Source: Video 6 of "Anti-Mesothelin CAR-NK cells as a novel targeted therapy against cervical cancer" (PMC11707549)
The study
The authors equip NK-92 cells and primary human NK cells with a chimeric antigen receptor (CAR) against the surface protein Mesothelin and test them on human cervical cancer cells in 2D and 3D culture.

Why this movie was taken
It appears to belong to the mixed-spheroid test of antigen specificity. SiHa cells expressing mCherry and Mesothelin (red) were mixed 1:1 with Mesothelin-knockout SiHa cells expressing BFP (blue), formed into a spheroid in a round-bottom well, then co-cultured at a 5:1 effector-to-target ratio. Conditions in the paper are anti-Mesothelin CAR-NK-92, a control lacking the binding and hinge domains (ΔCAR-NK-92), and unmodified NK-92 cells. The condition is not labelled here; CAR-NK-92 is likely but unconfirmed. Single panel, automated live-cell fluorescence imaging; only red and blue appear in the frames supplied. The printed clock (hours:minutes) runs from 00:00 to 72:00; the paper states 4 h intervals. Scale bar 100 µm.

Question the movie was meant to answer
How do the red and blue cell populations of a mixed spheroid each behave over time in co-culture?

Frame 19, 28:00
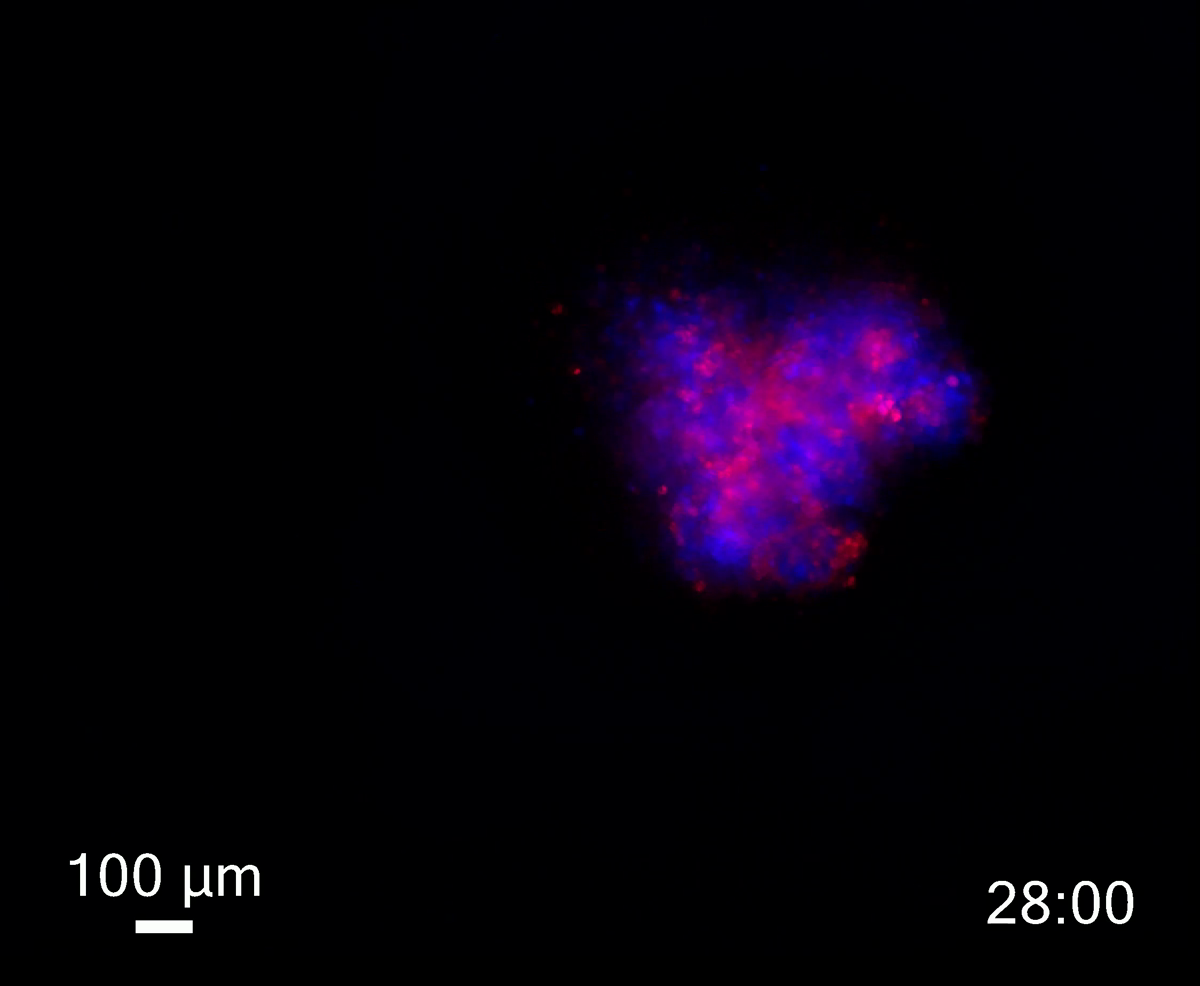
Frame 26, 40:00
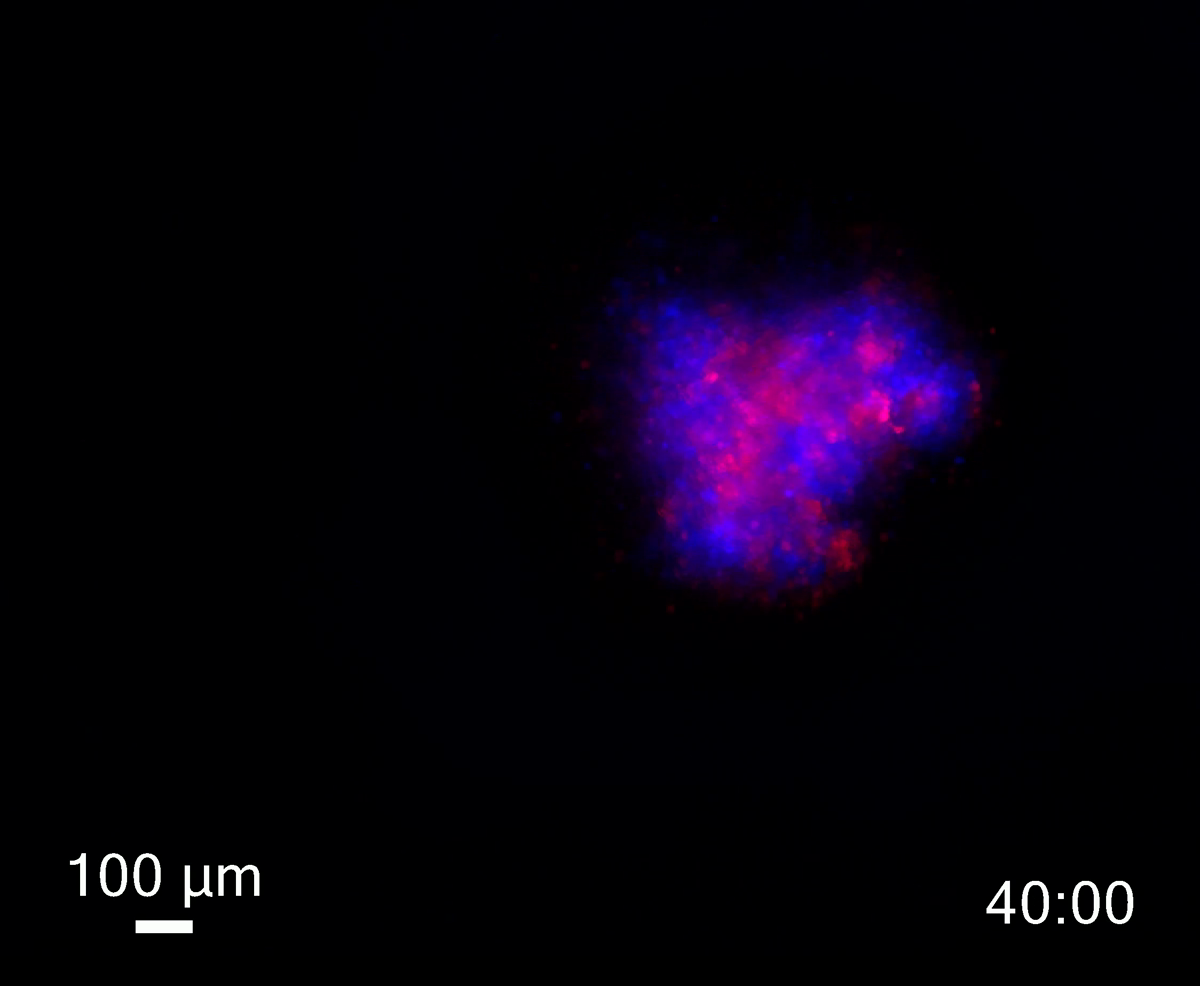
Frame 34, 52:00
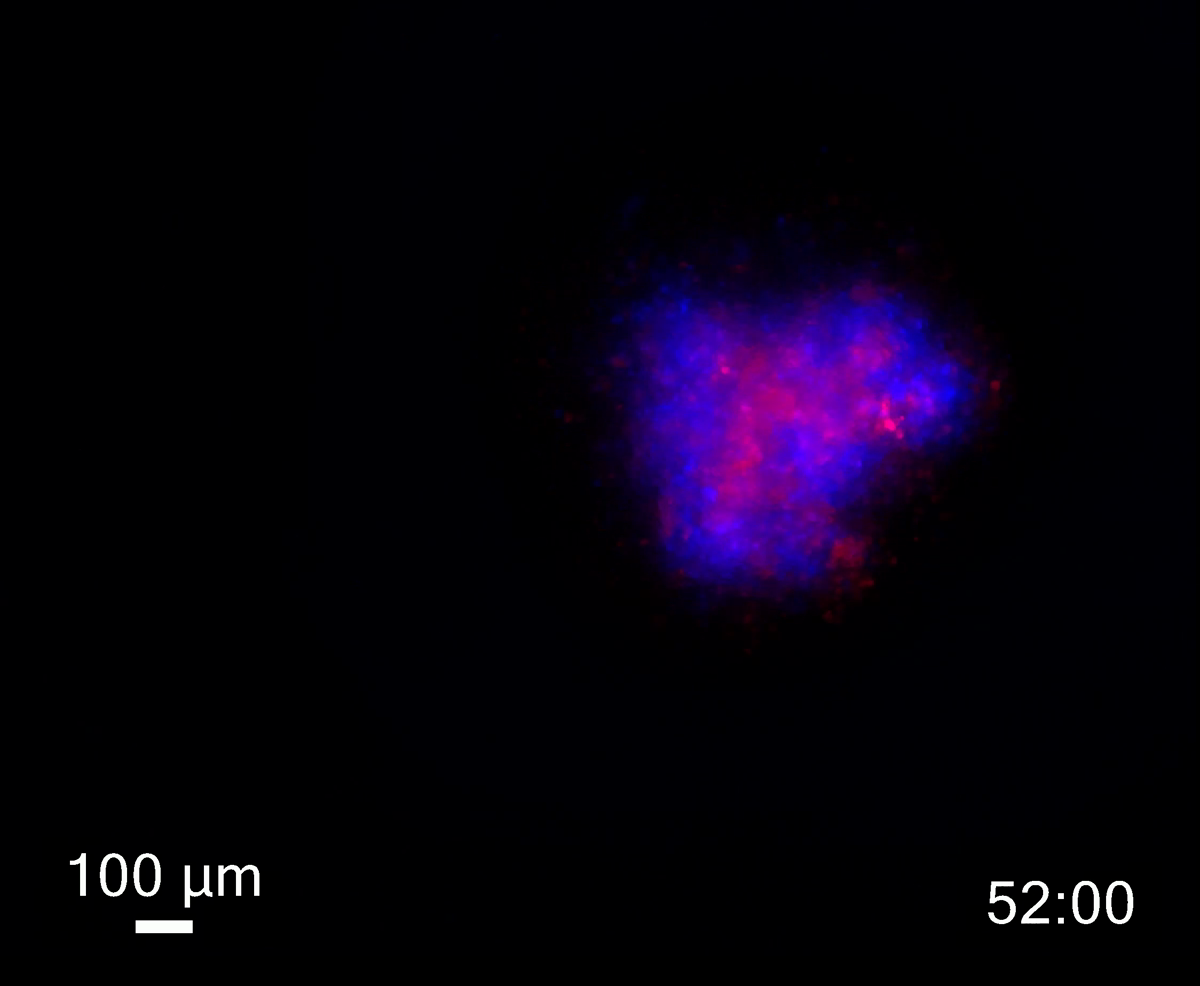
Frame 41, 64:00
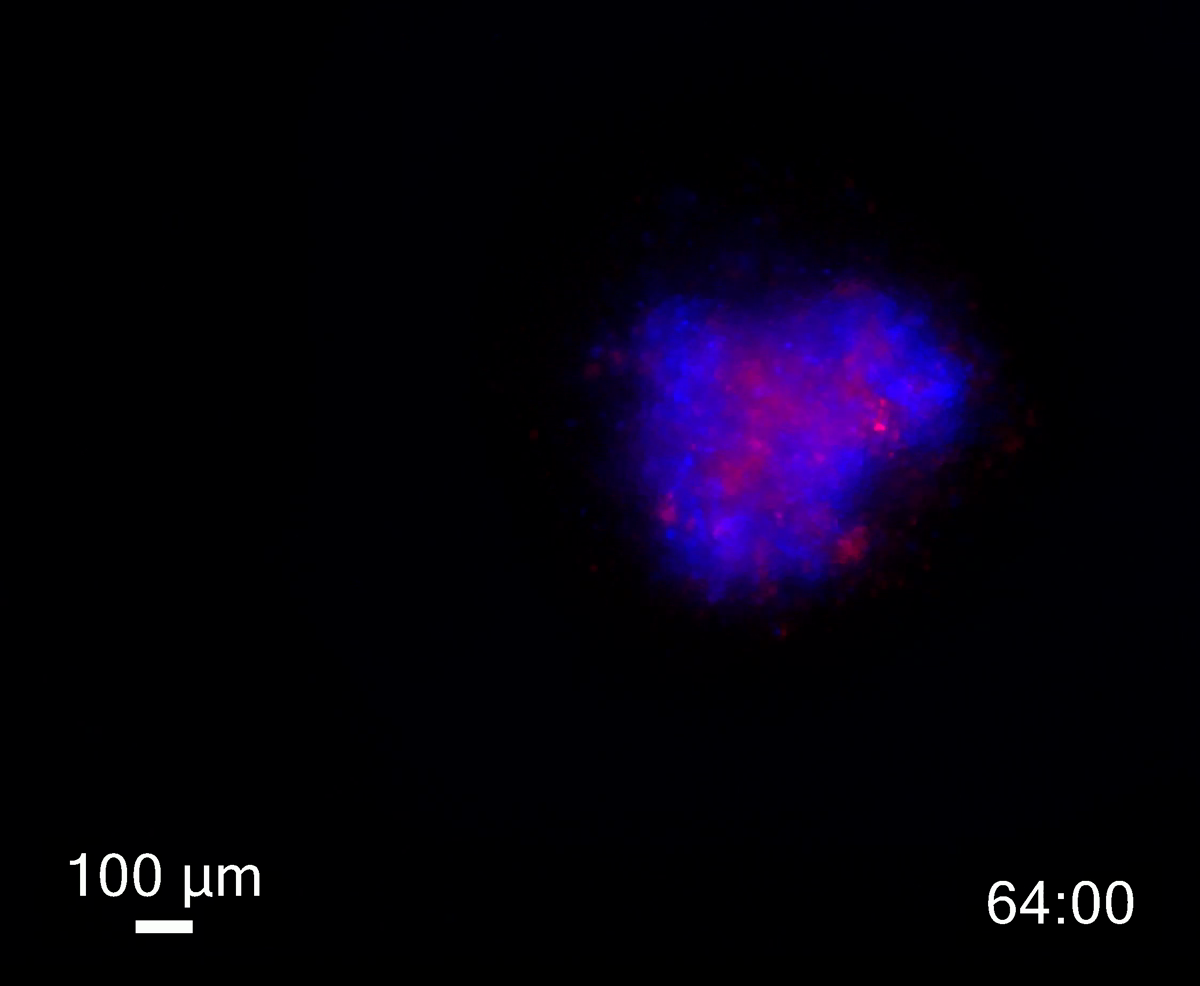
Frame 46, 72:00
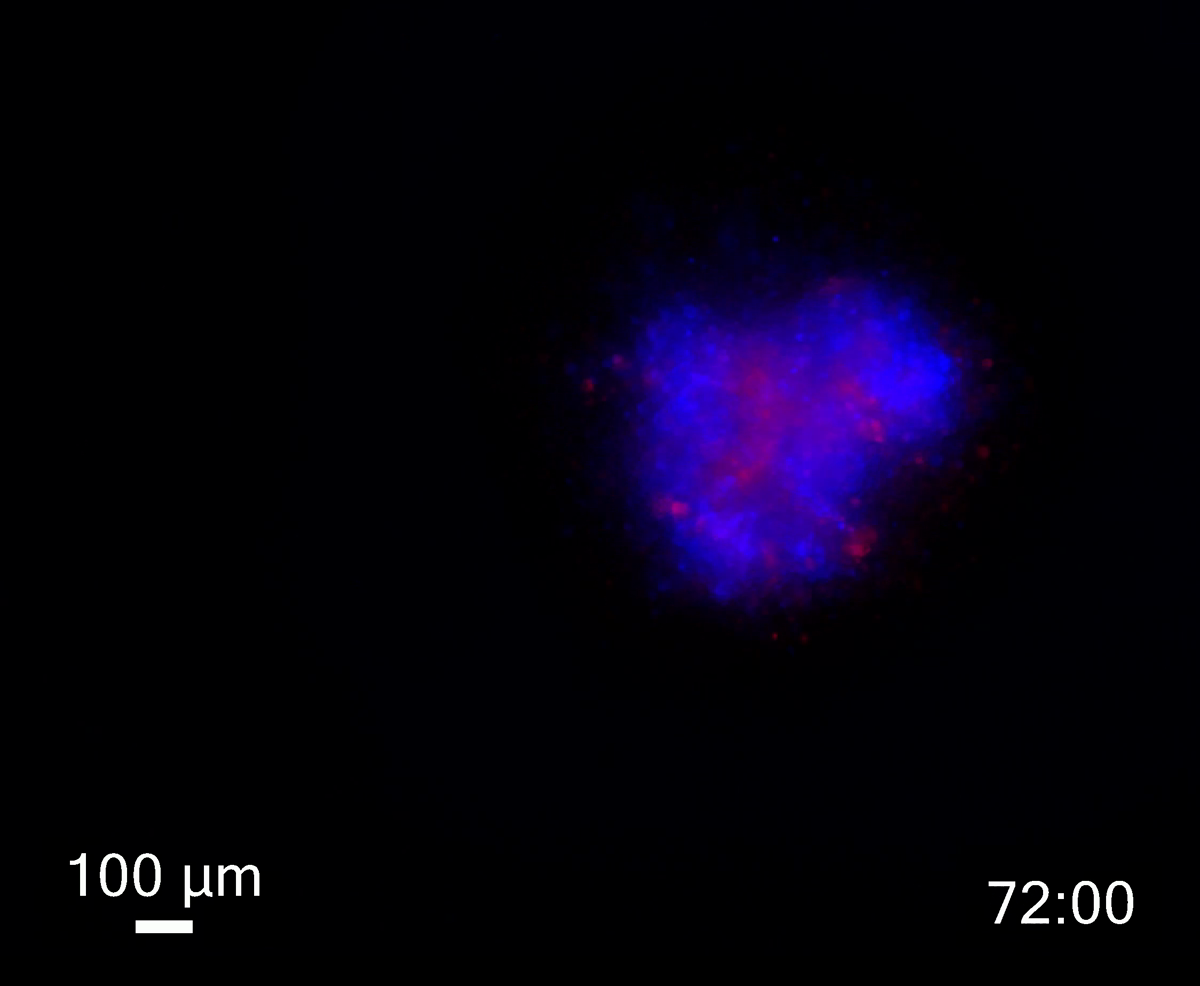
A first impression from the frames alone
Net loss of Mesothelin-bearing cells starts only after about 40 h, while knockout signal keeps rising. Seen: mCherry gains slightly to about 40:00, then falls at every later interval while BFP rises. Known: NK cells can kill a contacted target within hours. Inference: the delay could be early killing masked by growth, slow NK entry into packed tissue, NK expansion or activation until a threshold is crossed, or mCherry persisting in dead cells. Each predicts a different spatial course. Defocus or a scattering NK layer should not lower mCherry while BFP rises, because shorter-wavelength emission is generally scattered more.

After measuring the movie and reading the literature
Late tumour-cell loss hides an earlier lag
In one tumour ball treated with engineered killer cells, the targeted cells' total signal falls only after about 40 hours, but compared with one control ball they were already falling behind by about 24 hours, with the centre lagging the rest, while untargeted cells grew as in the control.

What cannot be tested comes first. There is one CAR spheroid movie and one control, with unlabelled NK cells, no death reporter and no depth stack. Timing of signal can be measured; killing, its cause and NK entry cannot.

The first reader's observation is right. Red from Mesothelin-bearing cells creeps to 1.05 of its start by 32–40 h, then falls in 8 of 8 later intervals to 0.69, while blue knockout signal rises in 18 of 18 intervals to 2.10. The turn is a plateau; resampling puts the peak at 24–40 h.

The supplement lists unmodified NK-92 and CAR-NK-92 as its two spheroid videos, matching Videos 5 and 6. In Video 5 red rises to 1.79 and blue to 2.06, with a flat ratio after 12 h. Blue grows alike in both wells; only red diverges. That argues against bleaching, focus, scatter and general toxicity, assuming equal exposure.

The control also corrects the reading. Red in the CAR well is 9.5% behind control at 24 h and 21% at 40 h, and its own red/blue ratio falls from 0.75 at 16 h to 0.61 at 40 h. Selective loss therefore precedes net decline. Its relative rate rises from 0.7%/h at 12–28 h to 2.6%/h at 52–72 h. Growth of surviving red cells can mask early loss; the late acceleration needs something more, and access, NK expansion and slow mCherry clearance all remain open.

The spatial test gave a mixed answer. Uncorrected, red/blue drops below 0.8 of its 16 h value at about 30 h in the outermost quartile and 52–55 h in the deepest, deepest last in 9 of 9 masks. But blue also grows more at the rim. After control correction the quartiles are in order in 0 of 9 masks. The deepest remains last in 8 of 9 (red) and 9 of 9 (red/blue) from a 16 h baseline, yet in only 4 of 9 for red/blue from 4 h. A lagging centre is plausible; a steady inward wave is not supported.

The paper's mean CAR curve falls from the first 4 h to about 0.4 at 24 h (Fig. 5D), so this well is slow and the 40 h turn is not general. Growth followed by decline is plotted for donor-1 NK cells and CAR-T cells. Slow destruction of SiHa spheroids with mostly peripheral NK cells was published in 2015 (PMC4422268).

Overall: a real signal with a largely ordinary explanation. Replicate wells with labelled NK cells, a death reporter and depth imaging would settle the rest.

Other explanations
1. Strictly silent lag, no killing before 40 h: against, red/blue in the CAR well falls from 0.75 at 16 h to 0.61 at 40 h while control stays flat. About 0.1. NK expansion or activation driving the late acceleration is not excluded: about 0.4 as a contributor.
2. mCherry persisting in dead cells: untested, no death reporter. About 0.3 as a contributor.
3. Bleaching, display scaling or defocus: red rises in the control and offsets do not matter; equal exposure is assumed. About 0.05.
4. Scatter or absorption by an NK layer or blue mass: blue should be hit at least as hard, and matches control. About 0.05.
5. Blue overgrowth alone: red falls absolutely, unlike control. About 0.05 for the total fall, but different blue growth by depth does explain part of the red/blue ring order.
6. Core lag as an effect of blur, out-of-focus light or regrouping of loose cells: supported in part by the baseline dependence in a check. About 0.35.

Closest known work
Nearest: PMC11707549 (source, opened): same assay, plots selective red loss with blue persistence; mean loss is early and no depth timing is described in passages read.
PMC4422268 (opened in parts): primary NK cells on SiHa and CaSki spheroids; destruction took much longer than in monolayers, most NK cells stayed peripheral, about 16% entered SiHa spheroids in 24 h. Same tumour line and a direct basis for slow access; differs: no CAR, no mixed antigen, no loss curve by depth.
PMC12520373 (opened in parts): live-imaged NK killing of spheroids, dose-, time- and line-dependent, HeLa within hours; differs: dead-cell dye, no antigen mixture.
PMC13198055 and PMC13265450 (opened in parts): CAR-NK-92 on spheroids over 5 days, and Mesothelin CAR-NK-92 killing speed; neither gives mixed-antigen depth timing in passages read.
PMC8410835, PMC7386628 (search abstracts only): multiple-hit T-cell killing with delayed onset.
Left as new: only the later loss in the deepest quarter of one mixed spheroid, not robust to every baseline.

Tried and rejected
A graded edge-to-core wave, claimed in my first draft: rejected, in order in 0 of 9 control-corrected masks. Offset clipping and saturation as the cause of the fall. Bleaching or drift. High-pass red as a killing marker: it also falls in control, so not used. Brightness matching supports later core loss in the CAR well, but the brightest control classes dip too. Whole-image sums on the 2D movies: uninformative because of the phase background. Searches match titles and abstracts only.

